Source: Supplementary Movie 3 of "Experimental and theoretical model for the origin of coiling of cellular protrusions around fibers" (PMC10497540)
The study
The authors combine a computer model of a membrane spreading on an adhesive fibre with live 3D imaging of cells on thin suspended fibres, to study how the leading edges of cell protrusions behave on fibres of different size and cross-section.

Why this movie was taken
It is one of three introductory movies of mouse muscle myoblasts (C2C12) extending protrusions along suspended polystyrene fibres. Magenta is GFP-labelled actin in the cell (the methods list a LifeAct-GFP construct); cyan is the fibre, coated with rhodamine fibronectin. Imaging was by dual-view light-sheet microscopy (diSPIM), with the two views fused, at about 330 nm resolution. The movie is a single panel, apparently a close-up 3D rendering. It has 120 frames; the clock runs from 00:00 to 04:57, which fits minutes:seconds at about 2.5 s per frame. Scale bar 5 µm. The caption gives only the movie number; the fibre is probably 200 nm in diameter, as in the related figure, and no label marks which end is the leading edge.

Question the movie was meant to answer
How do the shape and position of the cell's actin-rich membrane change over time relative to the fibre?

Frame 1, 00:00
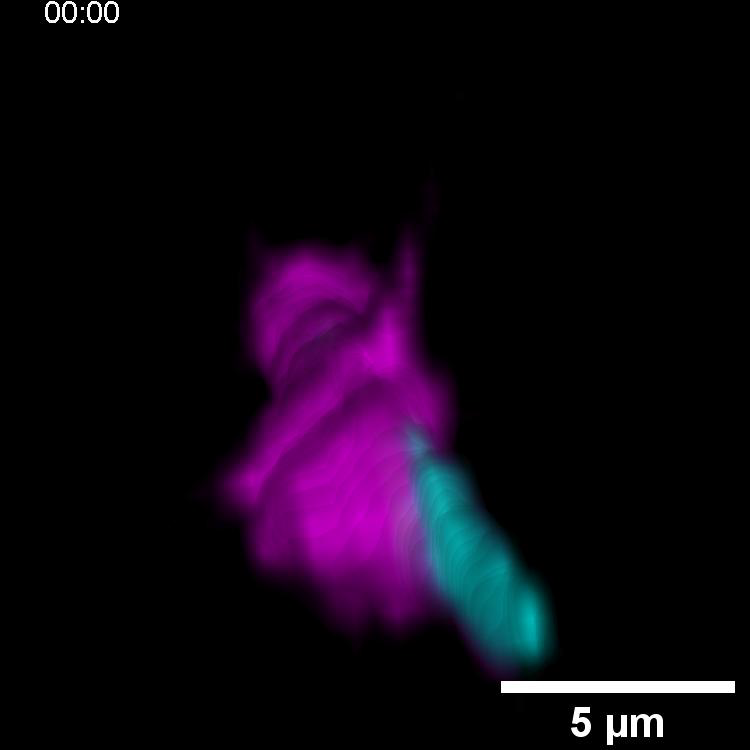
A mouse myoblast is extending a protrusion along a fibronectin-coated fibre hung in open space, so its membrane can grip only a thin, strongly curved support. In such cells, integrins bind fibronectin and link it to the actin network, while actin polymerizing against the membrane, branched by Arp2/3 in sheets and bundled in filopodia, pushes the edge outward. Membrane tension and bending cost resist this, and adhesion favours wrapping. In earlier work on suspended fibres, protrusion edges also swung around the fibre axis. The movie asks whether this edge hugs the fibre, stands off it, or moves around it.

At the start, the actin-rich membrane is not a snug sleeve. LifeAct marks a broad, lopsided sheet reaching about 4 µm to one side of the fibre, with folds or overlapping ridges that suggest ruffled lamellae. A thin spike, probably a filopodium or a fin seen edge-on, points away from the cell body of signal. The fibre is bare on its near face at one end and disappears into or behind actin at the other; a faint actin rim along its exposed underside may be a thin adherent layer. Blur makes the fibre look thicker than its probable 200 nm. One frame cannot show which way the edge is advancing.

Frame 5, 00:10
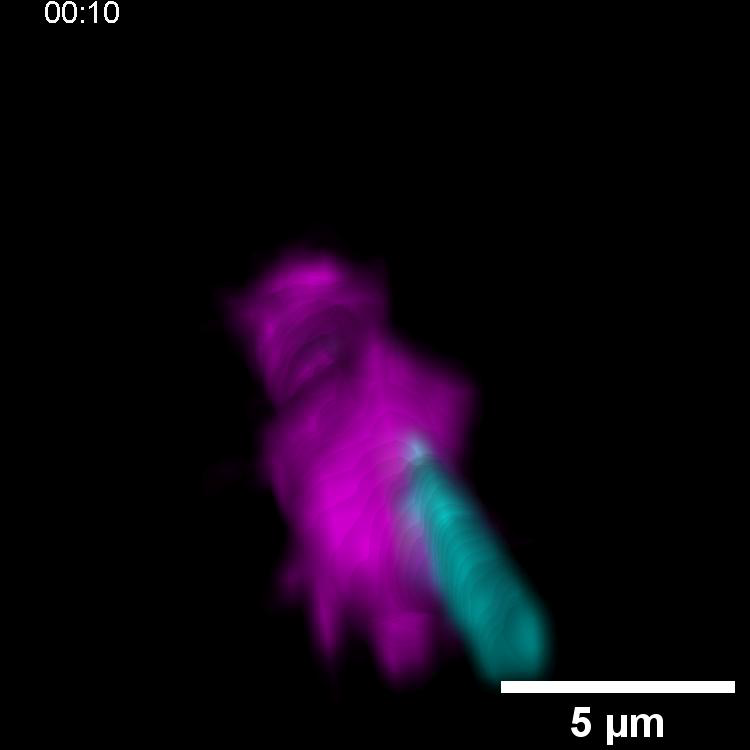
The myoblast is remodelling its actin-rich edge around a nearly fixed fibre, withdrawing some parts while extending others. The side corner farthest from the fibre pulls in by about 1 µm, mostly after the first 5 s, and the overlapping ridge there flattens. Meanwhile the free margin beside the fibre splits into a blunt lobe, then a tapered finger, reaching roughly 1 µm farther. That rate, near 0.1 µm/s, is plausible for actin polymerization at the membrane, with filaments probably bundling in the finger, though a sheet swinging into view could add to it.

The spike shortens steadily and is gone by 00:10. Its bright base vanishes last, just as a flap widens across the fibre, so it may have been a fin that folded over rather than a retracting filopodium. The faint actin rim under the fibre has also faded, which weakens my suggestion of a stable adherent layer there. Actin does not advance over the bare fibre face, so this is reshaping around the fibre, not clear progress along it.

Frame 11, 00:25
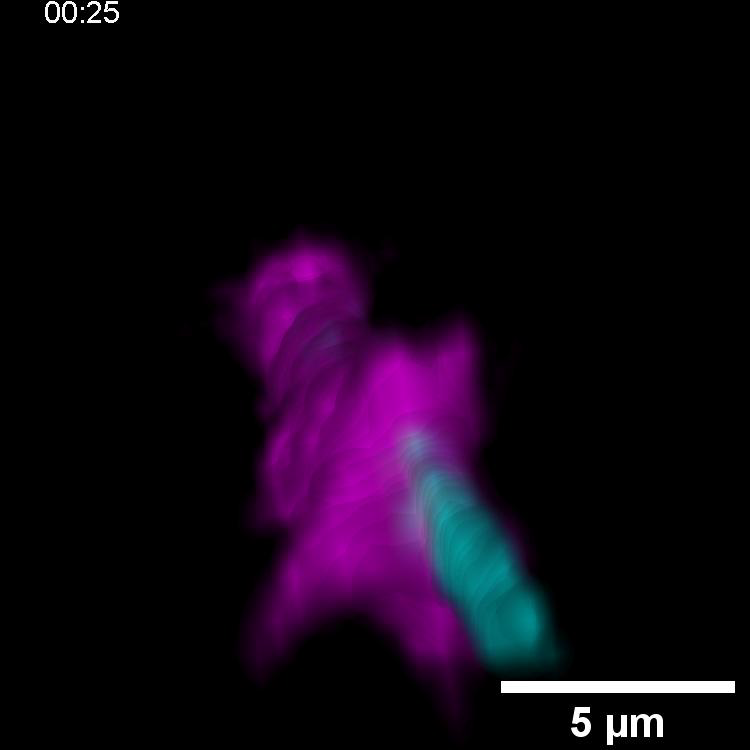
The myoblast's free margin opens into a two-horned fan beside the fibre. The finger swings away from the fibre by about 1.5 µm and broadens at its base, while the blunt lobe shifts toward the fibre, flattens into a band near 00:20, then draws out into a tapered tip about 1 µm longer. The tips move in opposite directions, so the sheet is not simply rotating rigidly around the fibre.

The edge between the horns becomes a smooth concave arc, though its deepest point hardly retreats. That shape suggests membrane and cortical tension stretched between two stiffer, probably actin-bundled, arms. Uneven polymerization along the margin could also produce it, and I cannot tell whether the tip nearest the fibre adheres or only lies in front of or behind it.

On the opposite side, small buds and a thin spike rise about 1 to 1.5 µm beyond the fibre at 00:12 to 00:17 and are mostly gone by 00:20, so the cell briefly probes the far flank too. The flap's corner there sharpens into a horn growing about 1 µm away from the exposed fibre, so it has not settled into a wrap. Little actin advances over the bare fibre, so the edge still mostly stands off it.

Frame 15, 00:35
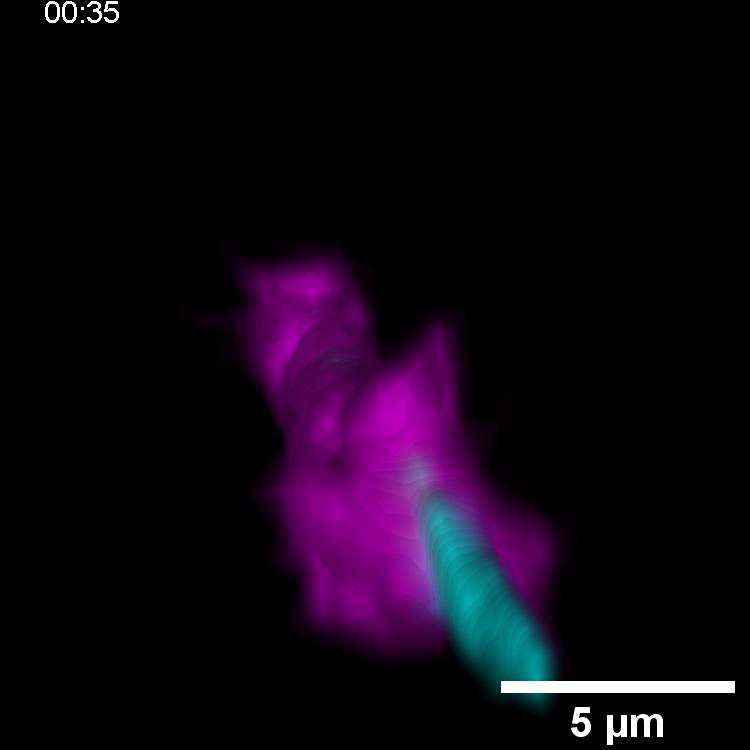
The myoblast dismantles its two-horned margin and now carries actin-rich sheet on both flanks of the fibre. The horn nearest the fibre shortens and slides toward or behind it, and is gone by 00:30. Over the same 5 s a lobe spreads about 1 µm out from the fibre's opposite flank. The simplest reading is that part of the sheet swings or spreads around the fibre's far side, but a separate protrusion growing there would look similar.

The far horn swings back toward the cell and shortens to a stub by 00:32, as a collapsing ruffle would. The arc between the horns bulges only about 0.5 µm, so the margin turns convex mainly because its arms go. They were therefore short-lived supports at best, and tension stretched between stiff arms now seems less likely.

Actin gains little ground over the fibre's near face: the late forward step is mostly a shift shared with the fibre.

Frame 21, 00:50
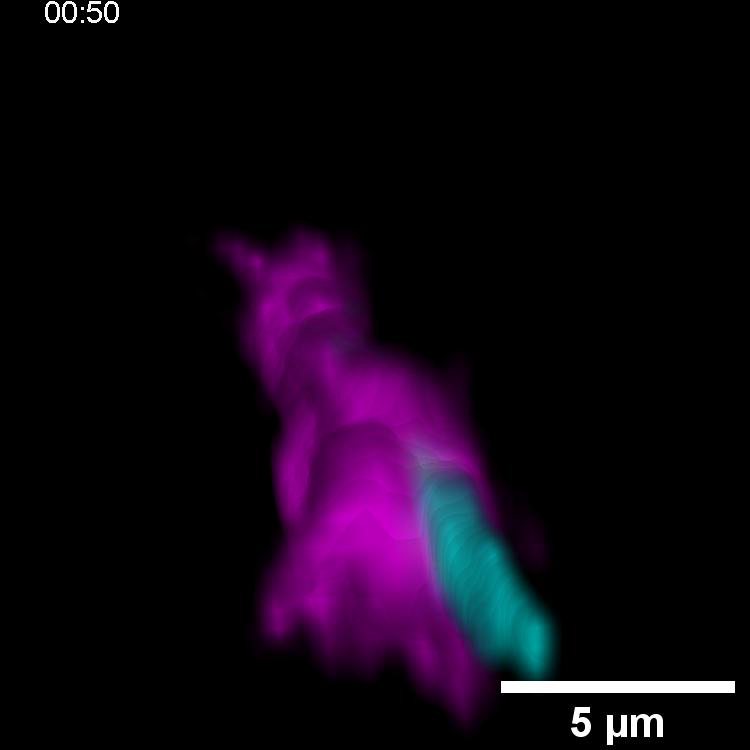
The myoblast goes back to a one-sided protrusion, losing the sheet on the fibre's far flank while its main sheet breaks into fingers. The far-flank lobe thins steadily from about 00:40 and leaves only a sliver and a faint remnant, so it never became a stable wrap. The horn on that side also folds or retracts into the cell by 00:42.

The main margin first narrows, draws into one point at 00:42, then frays into several short fingers that fan out by 00:50. The one beside the fibre is the longest, gaining about 1 µm in the last 5 s, probably by polymerization in bundled filaments. A curved ridge now crosses the sheet, suggesting a fold or overlapping layers.

Loss on one flank and spreading on the other could mean the sheet is swinging back around the fibre, but the fingers mostly appear after the lobe has shrunk, so separate retraction and growth fits as well. At the other end, a thin filopodium-like spike lengthens until about 00:42, then becomes shorter and thicker. Actin still gains no clear ground over the bare near face.

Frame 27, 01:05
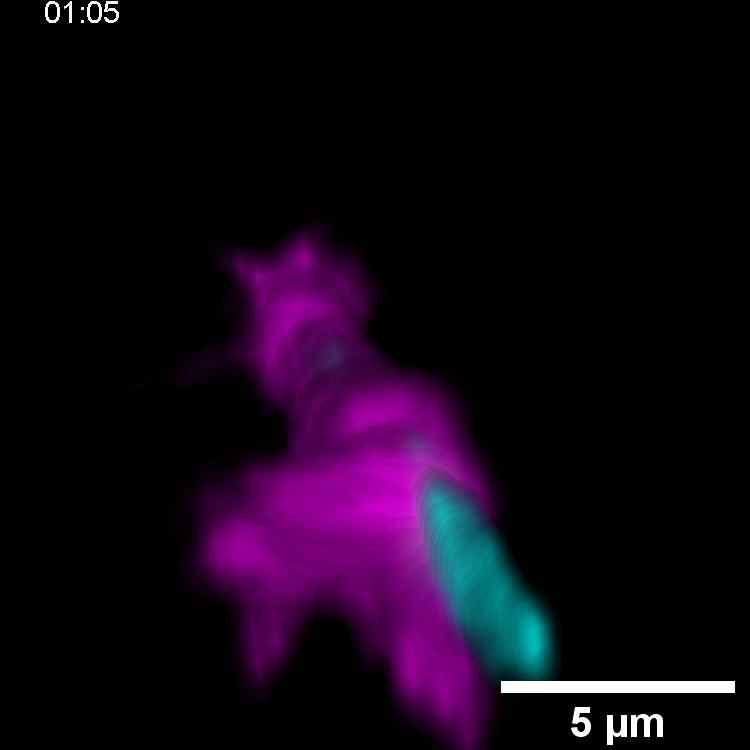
The myoblast rebuilds its frayed margin into a wider, two-armed fan, still entirely on one flank of the fibre. The short fingers first consolidate into a central point and a thin finger beside the fibre. From about 01:00 the sheet spreads sideways by over 1 µm, its outer finger shifts away from the fibre, and the fibre-side finger thickens into a broad arm reaching past the fibre's visible end. New polymerization could drive both, though a sheet swinging around the fibre would also widen the view.

The margin between the arms ends as a concave arc about 1 µm behind its 00:50 position. This retreat makes tension between stiffer arms more plausible again than I suggested at 00:35, but local actin disassembly would look similar.

The curved ridge flattens into an actin-rich band running outward from the fibre, perhaps a fold opening or a lamella turning edge-on. The far-flank remnant is gone, and the bare near face still gains no clear actin cover. A faint, probable filopodium appears near the other end.

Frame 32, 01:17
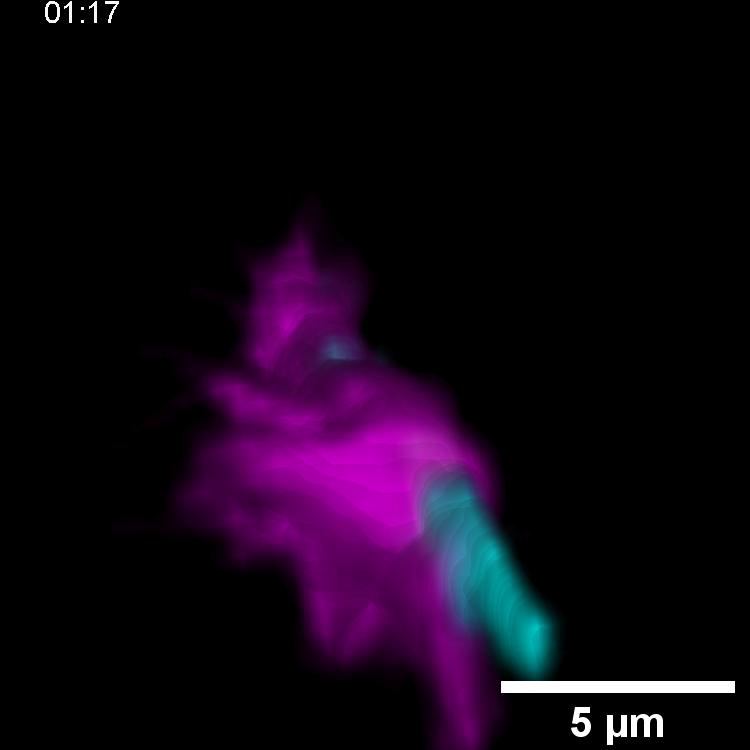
The myoblast replaces its two-armed margin with a new central lobe, moving protrusion closer to the fibre. The outer finger bends away and shortens from 01:07, merging into a ragged side edge by 01:12. A lobe emerges from the concave arc at about 01:10 and fills it, advancing roughly 1 µm by 01:17, a pace polymerization could supply. Because growth starts while the finger is still withdrawing, the arc was either releasing tension as its support failed or being overcome by local actin assembly; the frames do not separate these.

The fibre-side arm persists but thins, so it may be the better-anchored part. Actin signal overlaps the adjacent edge of the fibre's near face at 01:17, a first hint of cover there, though one frame of blended signal is not proof of wrapping.

Behind the fan, a folded flap reaches over 1 µm outward mostly in the last 2.5 s. That is fast for polymerization alone, so a ruffle probably unfolded or swung into view. Faint, probable filopodia flicker along this flank.

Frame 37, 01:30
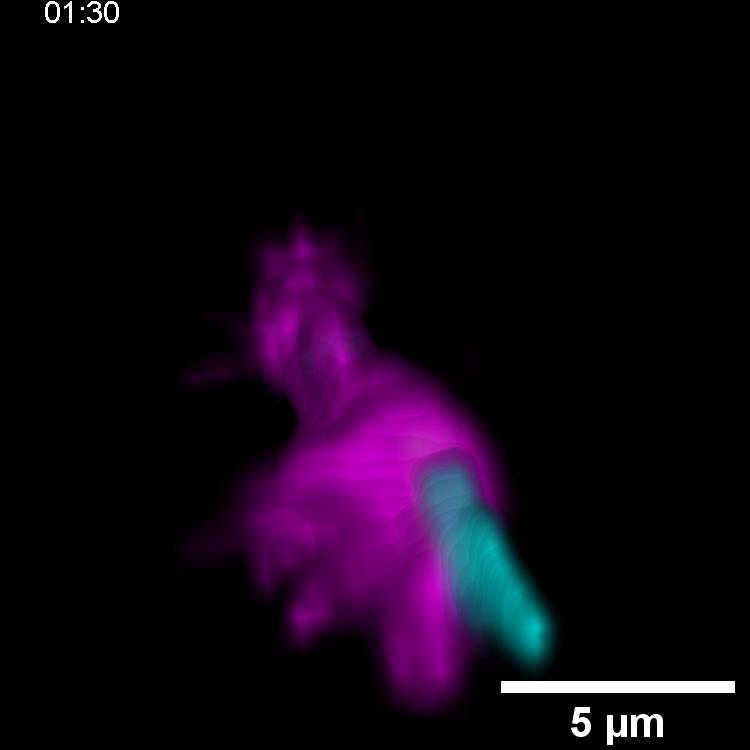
The myoblast pulls its protrusion in toward the fibre, replacing a spread fan with a compact sheet and a blunt fibre-side arm. The folded flap behind the fan is gone by 01:20. Such abrupt appearance and loss supports a ruffle folding or swinging through view rather than steady assembly and disassembly.

Also by 01:20, the central lobe splits into two fingers. The one nearer the fibre retracts or merges into the arm by 01:22, leaving a deep notch that partly refills by 01:27. The outer sheet first narrows into a side arm, then withdraws about 1 µm, leaving a ragged margin. The fibre-side arm widens, shortens by nearly 1 µm or more, and tilts away from the fibre, so it was less firmly anchored than I suggested. Its actin brightens beside the fibre, through compaction, new assembly or an edge-on view.

The slight actin cover at the fibre's sheet-side edge stays without growing much, and the rest of the near face is bare, so wrapping remains unsupported. A whole-cell view with the same clock and matching shapes (Supplementary Movie 1) shows this to be a protrusion tip, which moves roughly 1 µm farther along the fibre at about this time. Retraction of the fan's sides therefore need not mean that the cell is backing off. One probable filopodium farther back persists from 01:20, unlike its flickering predecessors.

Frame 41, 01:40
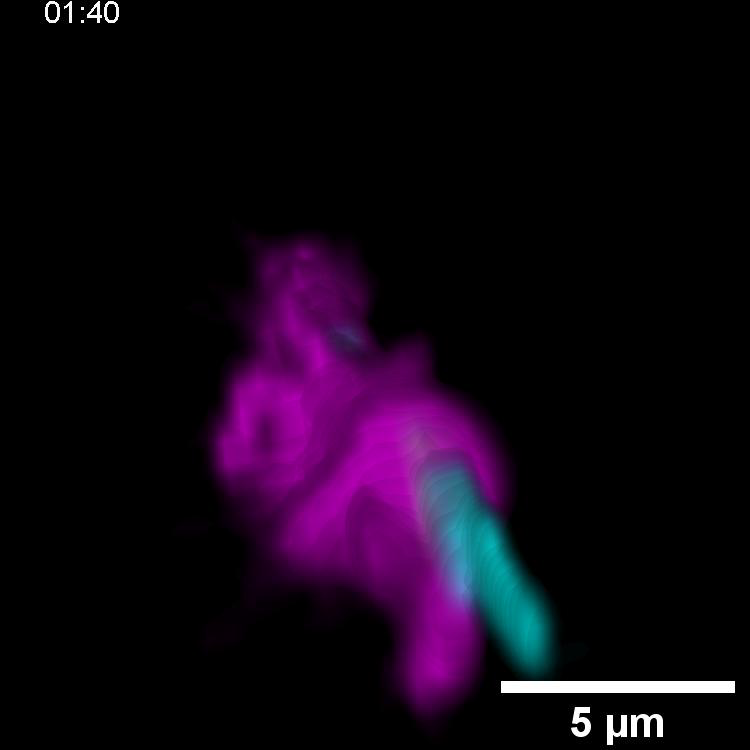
The myoblast gathers the outer part of its sheet into an arm, then sweeps it back along the protrusion and curls it. The ragged margin draws to a point by 01:32, and the arm's end then moves about 2.5 µm over about 5 s. At about 0.5 µm/s, this is too fast for polymerization alone, so an existing flap probably swung or folded, perhaps partly around the fibre. By 01:40 it forms an actin-rich rim around a dim centre, like a curled ruffle or shallow cup; its closure is not shown.

The fibre-side arm does not swing with it, so the whole edge is not rotating rigidly. It lengthens by nearly 1 µm until 01:35, then shortens and becomes blunter. A crease now separates the curled flap from the remaining sheet, while a small horn rises on the far flank from 01:35.

Actin still overlaps the fibre's adjacent edge at 01:40, but this cover has not spread across the near face, so it does not establish wrapping. The probable filopodium I called persistent lengthens at 01:32, then fades by 01:37, so it too was short-lived.

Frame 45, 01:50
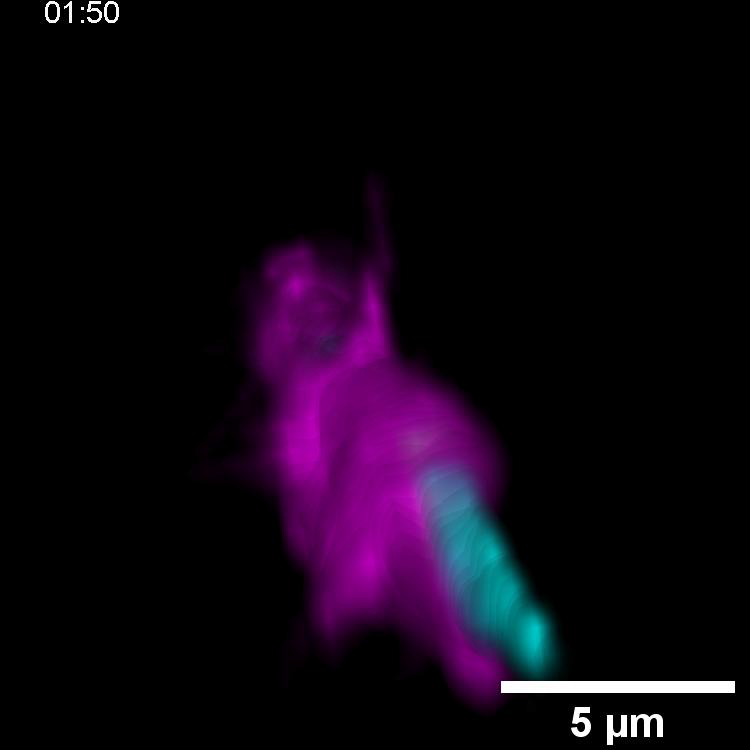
The myoblast draws its one-sided protrusion in toward the fibre and reorganizes it into two forward-pointing arms. From 01:42 the fibre-side arm tilts, its tip moving over 1 µm until by 01:50 it runs alongside the fibre and hooks toward the fibre's visible end. The outer corner extends into a narrow finger by 01:47, which then thickens and shifts the same way, as does the flap. This shared direction makes a swing around the fibre more plausible than in earlier notes, but the far-flank margin does not broaden, so inward contraction also fits.

The curled flap loses its dim centre by 01:42 and flattens into a thin band, so it looks like a collapsing ruffle; no cup closure or uptake is shown.

Farther back, a spike about 3 µm long appears between 01:42 and 01:45, too fast for polymerization alone. A fin turning edge-on is likelier, and its base then brightens. Actin overlap stays near where the fibre emerges, without clear wrapping.

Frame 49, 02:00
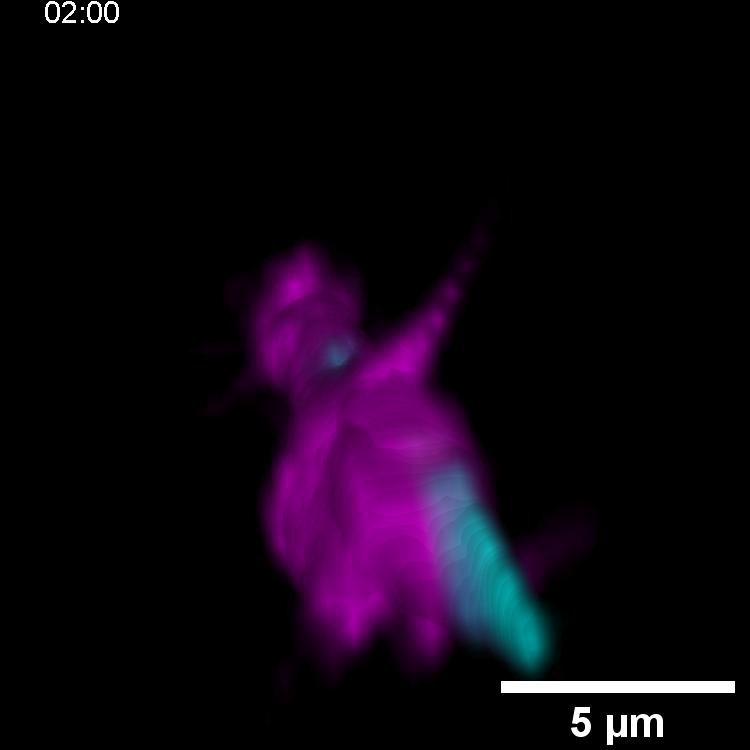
The myoblast appears to pass part of its fibre-side arm behind the fibre, the best evidence so far for an edge swinging around it. The arm's tip stays against the fibre's visible end at 01:52, then slips from view by 01:57. As it goes, a faint actin signal appears on the far flank at 01:55 and reaches over 1 µm outward by 02:00. The simultaneous whole-cell view (Supplementary Movie 1) fits continuous motion: a flap on one side of the tip swings outward and rearward during these seconds. It does not show a full turn, so this may be a partial swing combined with a rearward sweep. A new blunt finger replaces the arm on the near flank by 02:00.

Farther back, the spike tilts steadily toward the far flank, its tip moving about 2.5 µm while its base broadens. It now looks more like a flexible, actin-bundled protrusion than the edge-on fin I proposed. Its sweep runs over the opposite side from the arm's, so the cell is not rotating rigidly.

Actin also begins to spread over the fibre's near face, whose bare stretch shortens from about 4.3 to 3.7 µm as projected, the first clear gain there. Fibre signal brightens in the neck behind the spike's base, probably as overlying actin thins.

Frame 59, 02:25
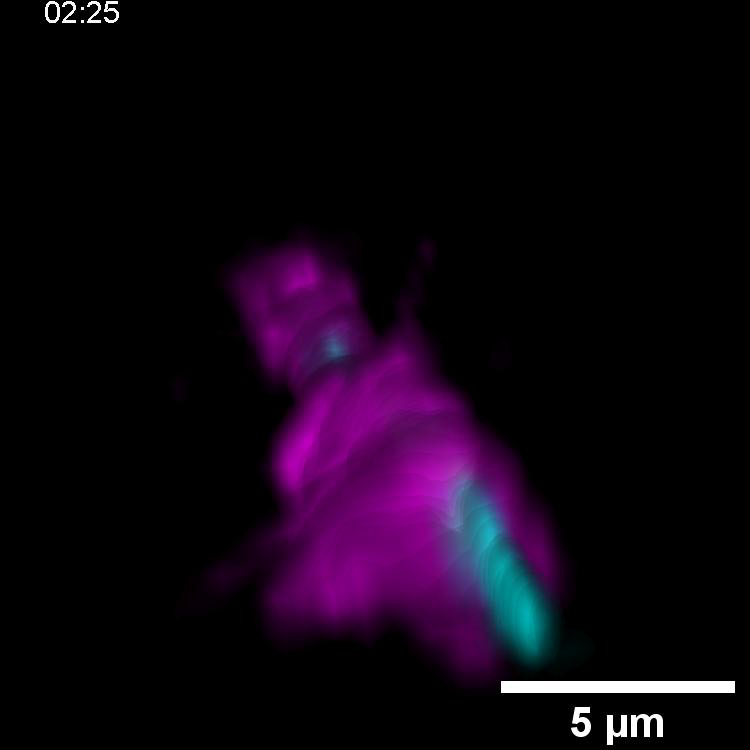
The myoblast appears to send a second finger behind the fibre, broadly repeating the earlier handover. The first far-flank finger sweeps back toward the cell, its tip moving over 2 µm in about 7 s, and is gone by 02:12. Meanwhile the near-flank finger lengthens by over 1 µm, leans toward the fibre and is mostly hidden by 02:12. A veil then emerges on the far flank at 02:17, widens by 02:20 and draws in alongside the fibre by 02:25. Local retraction followed by new growth remains possible, because the passage behind the fibre is hidden, and the simultaneous whole-cell view shows no equally clear rearward-swinging flap this time.

The main sheet broadens into a fan, with a crease separating it from a folded flap behind, probably as new lamella spreads beneath or beyond an older ruffle. Actin now flanks the fibre on both sides and keeps spreading over the fibre's sheet-side edge by about 0.5 µm. The bare stretch, shortest near 02:15, is about 3.5 µm long by 02:25, so cover advances unevenly and slowly. The rear spike tilts back, shortens and fades, so it was also transient.

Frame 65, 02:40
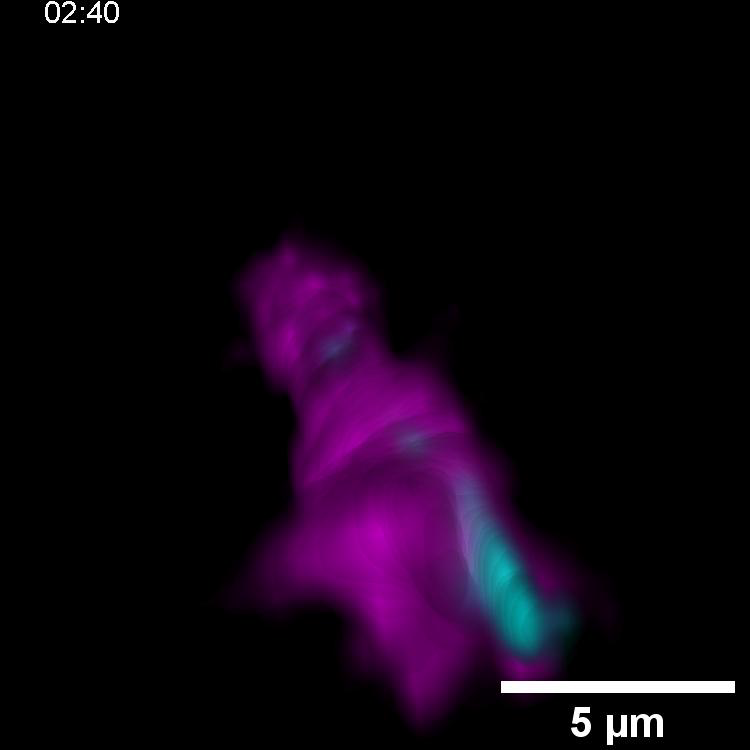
The myoblast may swing actin around its fibre a third time, but the link is weak. The near-flank arm beside the fibre's end disappears by 02:30, just as a horn rises on the far flank. That horn reaches about 2 µm outward by 02:37, then mostly fades. The veil already on that side could have drawn into the horn, however, so a transfer behind the fibre is not shown. Three handovers spaced roughly 15 to 20 s apart suggest that the edge keeps probing both flanks, but they are too few, and too partly hidden, to establish regular circulation.

A new near-flank finger starts at 02:32 and gains about 2 µm by 02:40. At around 0.2 µm/s, polymerization in bundled filaments may be helped by a swing into view. By 02:40 its actin-rich core continues back into the sheet, leaving a dimmer zone beside the fibre, perhaps a thinner or concave membrane.

The older flap flattens behind its crease, where fibre signal flickers through, so actin probably crosses the fibre as a thin layer there. Ahead of it, actin advances over the near face by about 0.6 µm, leaving nearly 3 µm bare.

